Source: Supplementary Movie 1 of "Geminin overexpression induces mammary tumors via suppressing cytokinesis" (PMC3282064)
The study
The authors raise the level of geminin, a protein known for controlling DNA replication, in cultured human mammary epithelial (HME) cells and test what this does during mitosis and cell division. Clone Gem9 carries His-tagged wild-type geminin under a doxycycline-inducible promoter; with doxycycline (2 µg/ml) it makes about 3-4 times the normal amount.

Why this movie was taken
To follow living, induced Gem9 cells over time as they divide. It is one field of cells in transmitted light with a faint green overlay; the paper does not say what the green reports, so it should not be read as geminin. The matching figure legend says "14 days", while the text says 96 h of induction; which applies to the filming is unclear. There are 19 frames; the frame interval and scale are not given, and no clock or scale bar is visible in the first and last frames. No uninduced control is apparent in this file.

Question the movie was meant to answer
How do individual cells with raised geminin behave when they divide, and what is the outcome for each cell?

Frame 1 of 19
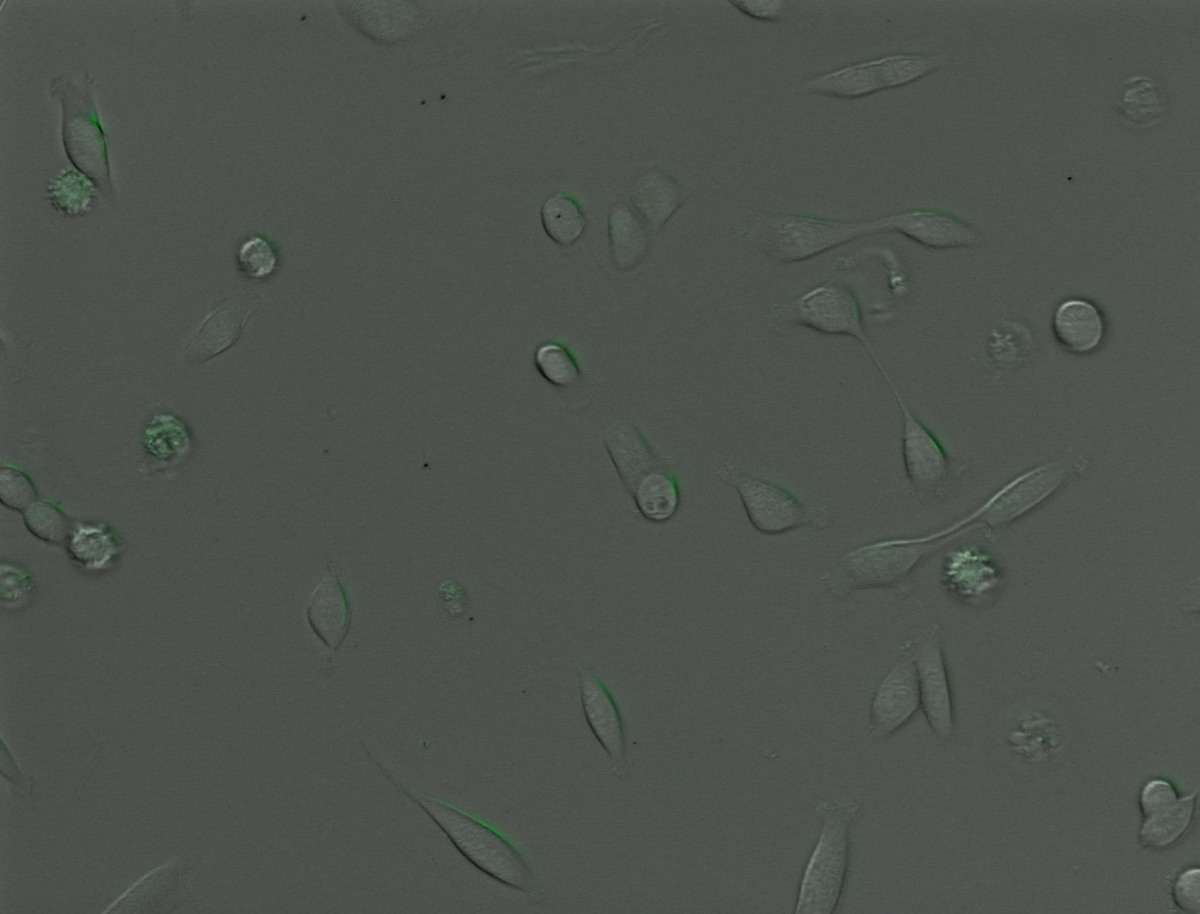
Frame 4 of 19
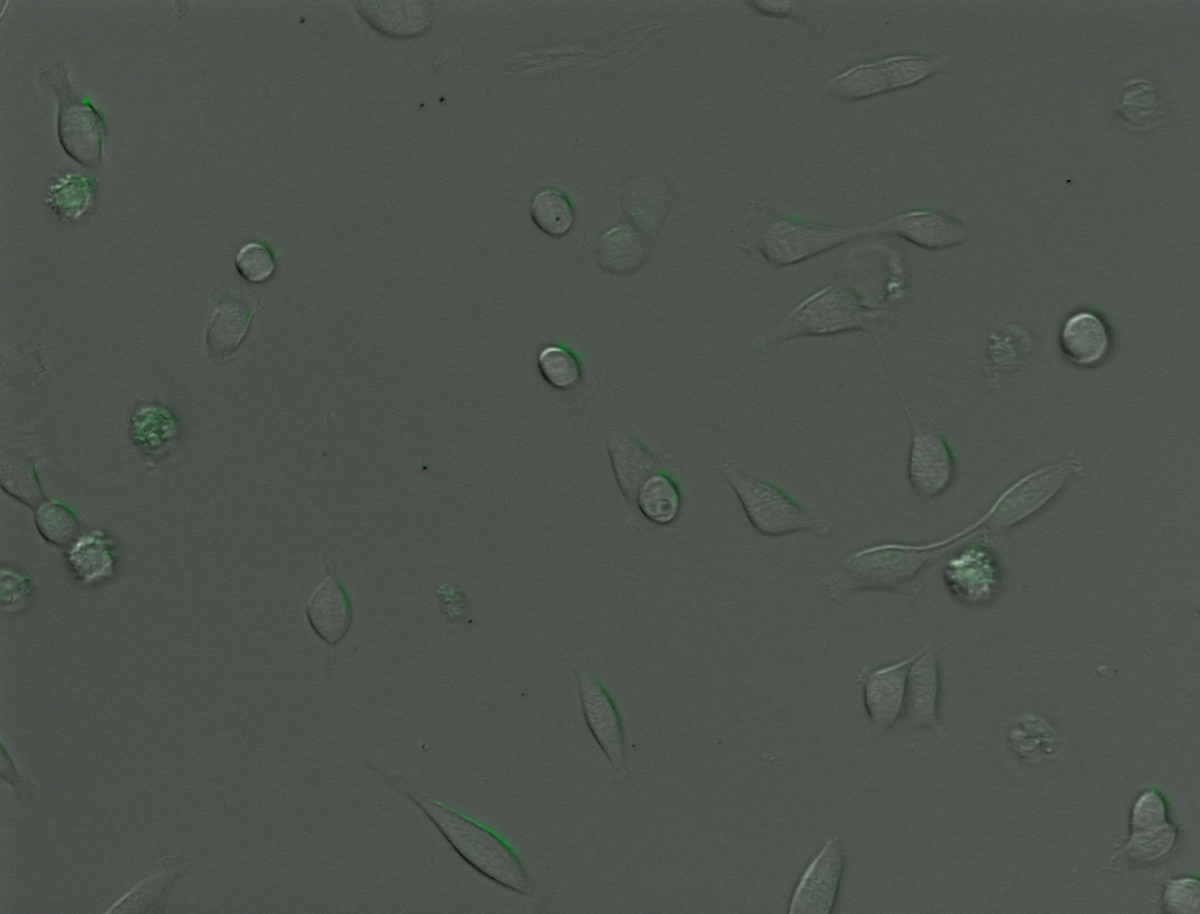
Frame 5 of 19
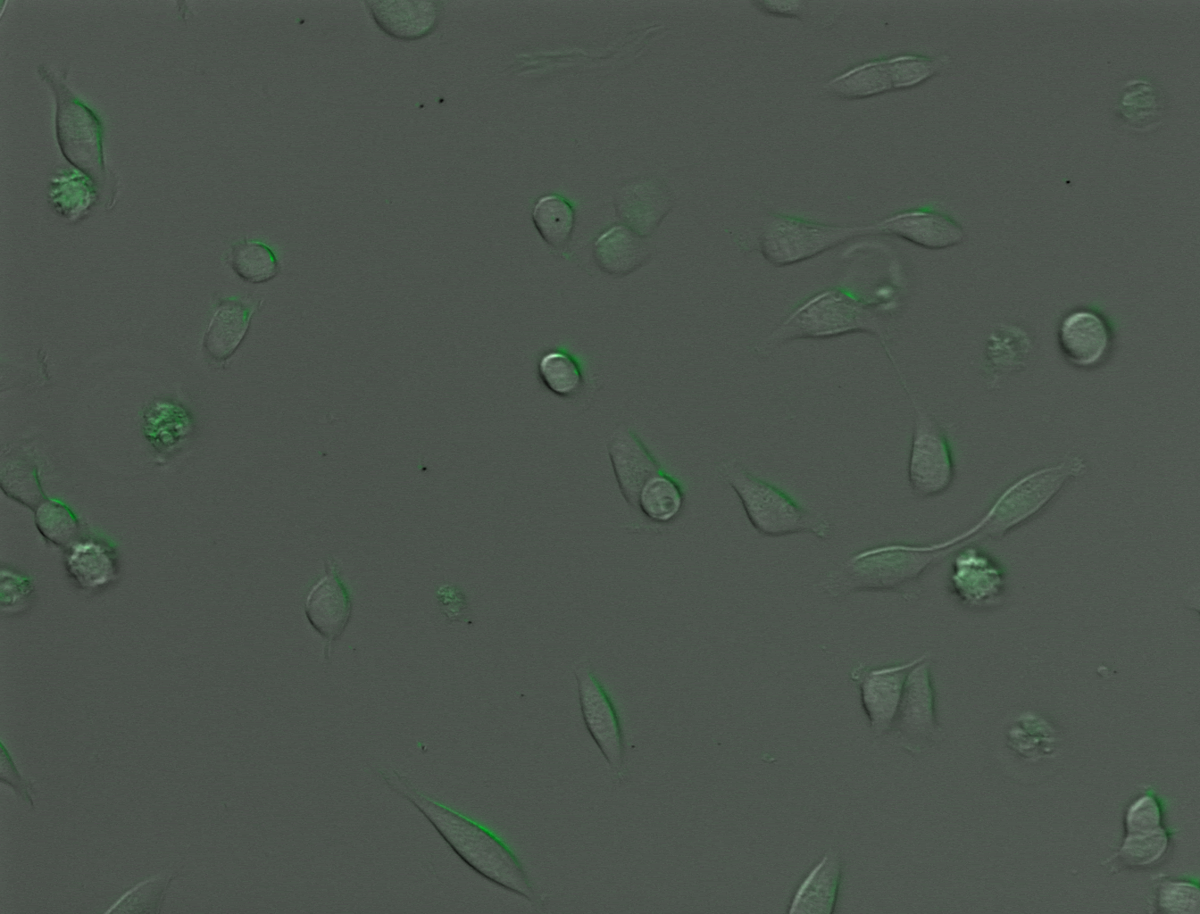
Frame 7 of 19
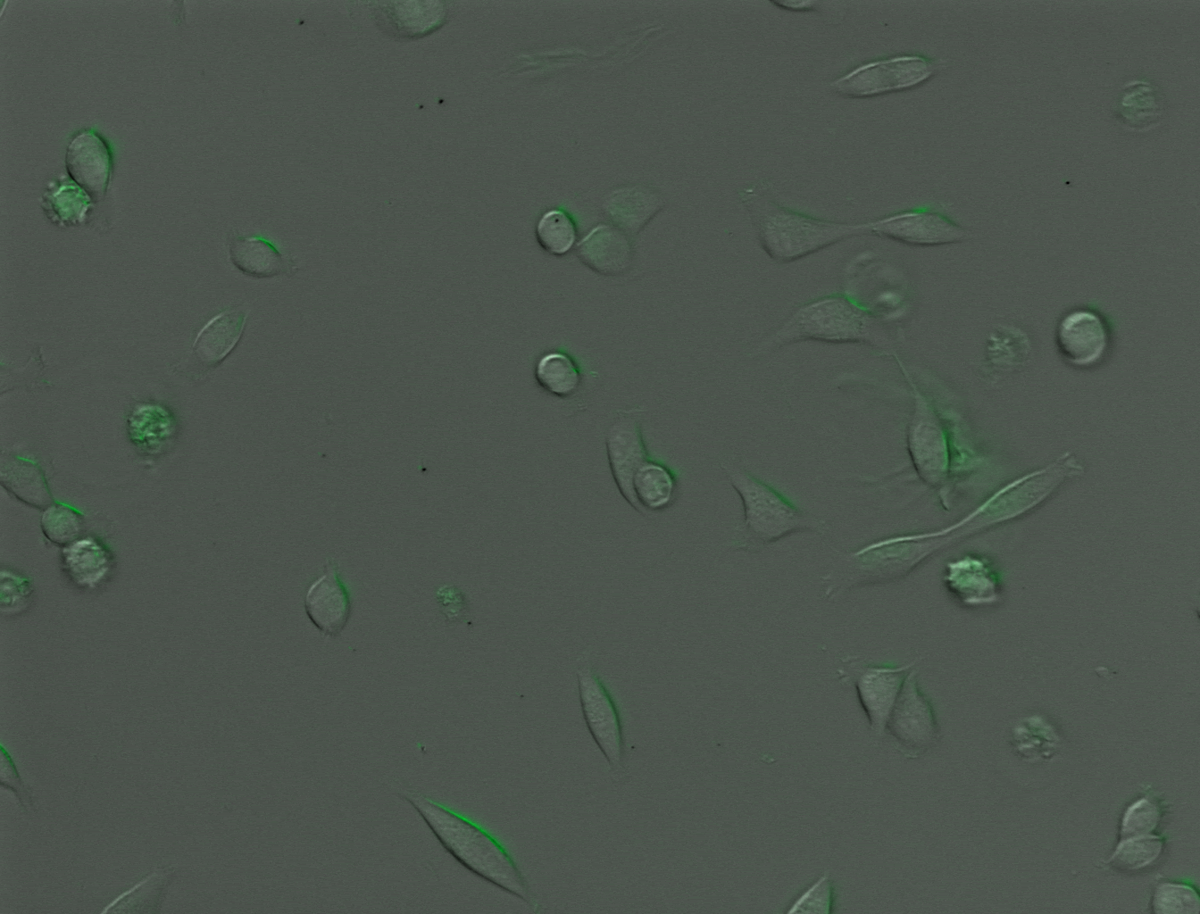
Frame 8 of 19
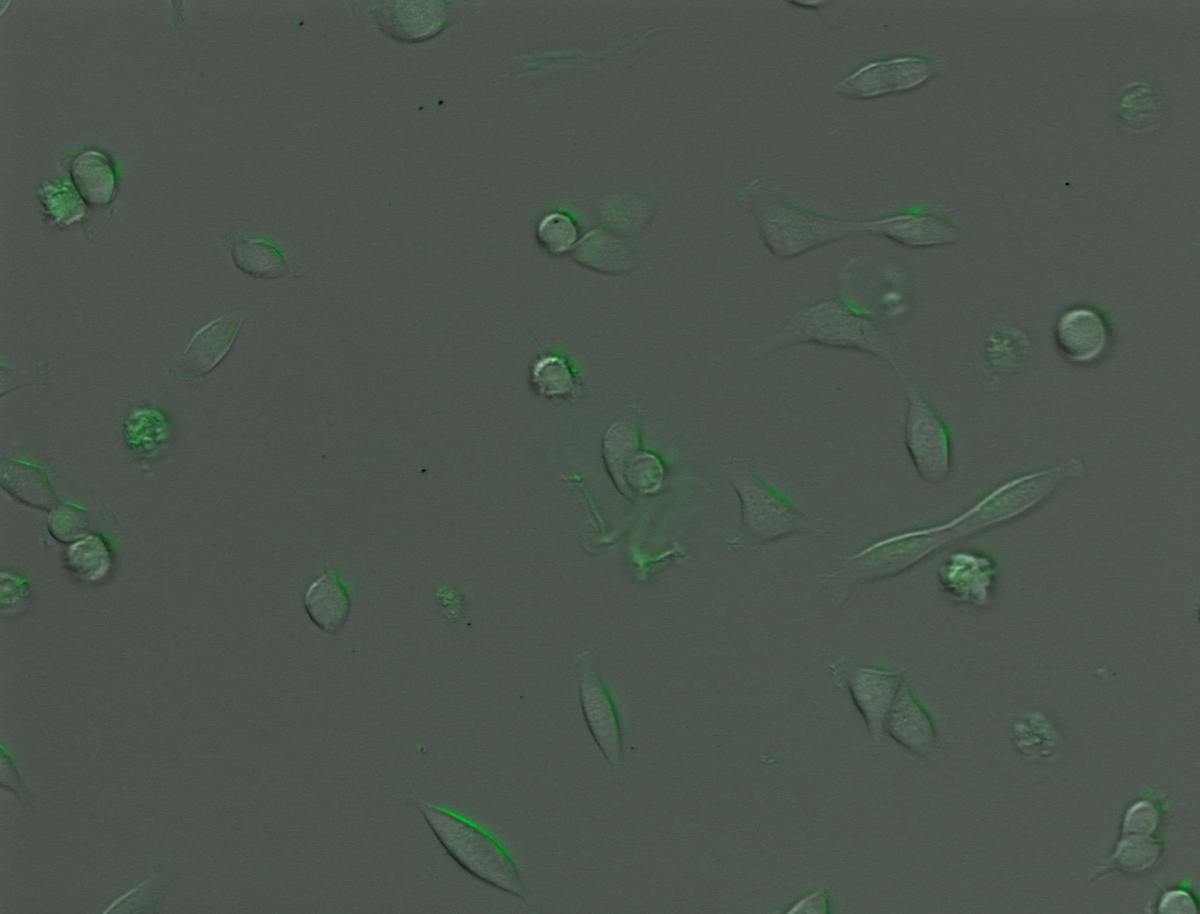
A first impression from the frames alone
A long thin tether between two spread cells converts into a broad neck instead of being cut. The link starts as a hair-thin strand about twice a cell body long. It holds while the lower cell loses its far foot (frames 7 to 8), becomes a broad neck as both cells spread into it (frames 8 to 9), narrows around frames 14 to 17, and is widest at frame 19. Bridges normally thin and are cut, and furrow regression usually happens early, before daughters are far apart. Late widening of a strand this thin would mean that the bridge never sealed or that it reopened. Alternatively, two lamellae may have crawled along a shared fibre and overlapped, so continuity is not shown.

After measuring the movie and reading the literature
Thin thread between two cells thickens again
In one pair of geminin-overproducing cells, a hair-thin thread joining them becomes a broad neck instead of breaking, an event the source paper already pictures as its failed-division example cell 2; whether the two cells really share cytoplasm was not tested.

What cannot be tested comes first: this film has no membrane, chromatin, midbody or dye signal, no control, and starts with the pair already joined. Whether these cells are sisters, or share cytoplasm at the end, is inference.

What is seen concerns one pair. Two spread cells are joined by a hair-thin thread that becomes a broad neck. After drift correction, the narrowest width is 5 to 6 px in frames 1-8, 7.5 at frame 9, 14.5 at frame 10, 10.5-11.5 at frames 16-17 and 20.5 at frame 19. The pair shortens from 252 to about 215 px as the link widens, lengthens to 226-231 px while it narrows, and shortens again as it widens. That inverse relation is one pair, is weaker in the last ten frames (p=0.056), and may be simple geometry.

The first reader's order needs correcting: the lower cell loses its far foot in frames 2-4, and the frame 7 'foot' is drifting debris. Cones grow onto the thread before the debris arrives.

Of two hair-thin links followed, one refilled and one parted: pair A thinned to a thread and was apart by frame 14. Pair 1 had a thicker link, widened, and compacted into a bilobed body. I first thought foot loss set off refilling. A check went against it: in A the outer end drew back and the link still thinned, and in pair 1 widening began before its left end collapsed. I withdraw that trigger.

The likeliest reading is an uncut bridge refilling, a late failure of division (about 60%). Two separate cells crawling together along a shared fibre remain a serious rival (about 35%): there are tufts at the junction in frame 12 and a blunt shoulder in frame 17.

The source paper already has the event. Figure 4E is this field rotated; its arrow 2 marks this thread, and panels to 140' show the neck and further shortening. Its legend calls the cell failed and tetraploid. For this cell, I found only shape in support. The supplement adds nothing.

Late reversal of an uncut bridge is also known in mammary epithelial cells: 3 of 14 bleomycin-treated cells became binucleate 4.6-12 hours after anaphase. What is left as new is a description of how one thread refilled, with no established cause. Earlier filming, membrane and chromatin labels, and dye transfer across the neck would settle it.

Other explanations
1. Two separate cells (sisters after abscission, or neighbours) on a shared retraction fibre or bridge remnant that crawl along it and abut or overlap. For: tufts in frame 12, shoulder in frame 17, re-narrowing at 14-17, label-free optics. Against: no gap or stable boundary seen, pair still joined to 140' in the figure. About 35%.
2. Tunnelling nanotube or similar link between non-sisters. The start is not filmed, so not excluded; no support. About 4%.
3. Artefact of drift, focus, repeated frames or debris. Against: registered distinct frames, opposite behaviour of pair A in the same frames, cones before debris. About 1%.
A chromatin thread holding the bridge is a mechanism within the best explanation; untested.

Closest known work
Nearest: PMC3282064 (source, opened): the same pair, pictured as failed cytokinesis.
Nearest independent: PMC3343085 (opened): human mammary epithelial cells; in bleomycin-treated HMEC-hTERT, 3 of 14 became binucleate by furrow regression 4.6-12.0 h after anaphase, 5 divided after bridge breakage and 4 stayed linked by a string. Same cell type and fork of outcomes; differs in cause (chromatin bridges) and has a chromatin label.
What is left as new: only the descriptive time course of one thread refilling from both ends as the pair shortens.
Others opened: PMC6702736 and PMC5823655: stalled fibroblast bridges mostly snap under traction, a few regress. PMC5192180, PMC12217976, PMC5412395, PMC4718638: binucleation or furrow regression from Aurora B, BLM, v-Src or chromosome bridges. PMC5438690: spheroid daughters return to one cell without long separation.

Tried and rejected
Foot loss or easing of traction as the trigger: proposed first, then checked in pairs A and 1 and withdrawn. Debris as the trigger: cones precede it. First width trace left the thread in frames 3-6; replaced by a check. Width measure on pair A failed at frames 12-13 (13.0 and 16.5 px, plainly wrong for a visible thread) and column profiles did not rescue it, so my automatic measures did not capture the parting control; it is by eye. Length segmentation for pair 1 is noisy (for example 191 then 243 px at frames 11-12) and for pair 2 fails at frame 7. Length-width correlation weakens to p=0.056 in frames 10-19. No membrane line found across the neck, but no positive control shows one could be seen. Green overlay not interpreted.

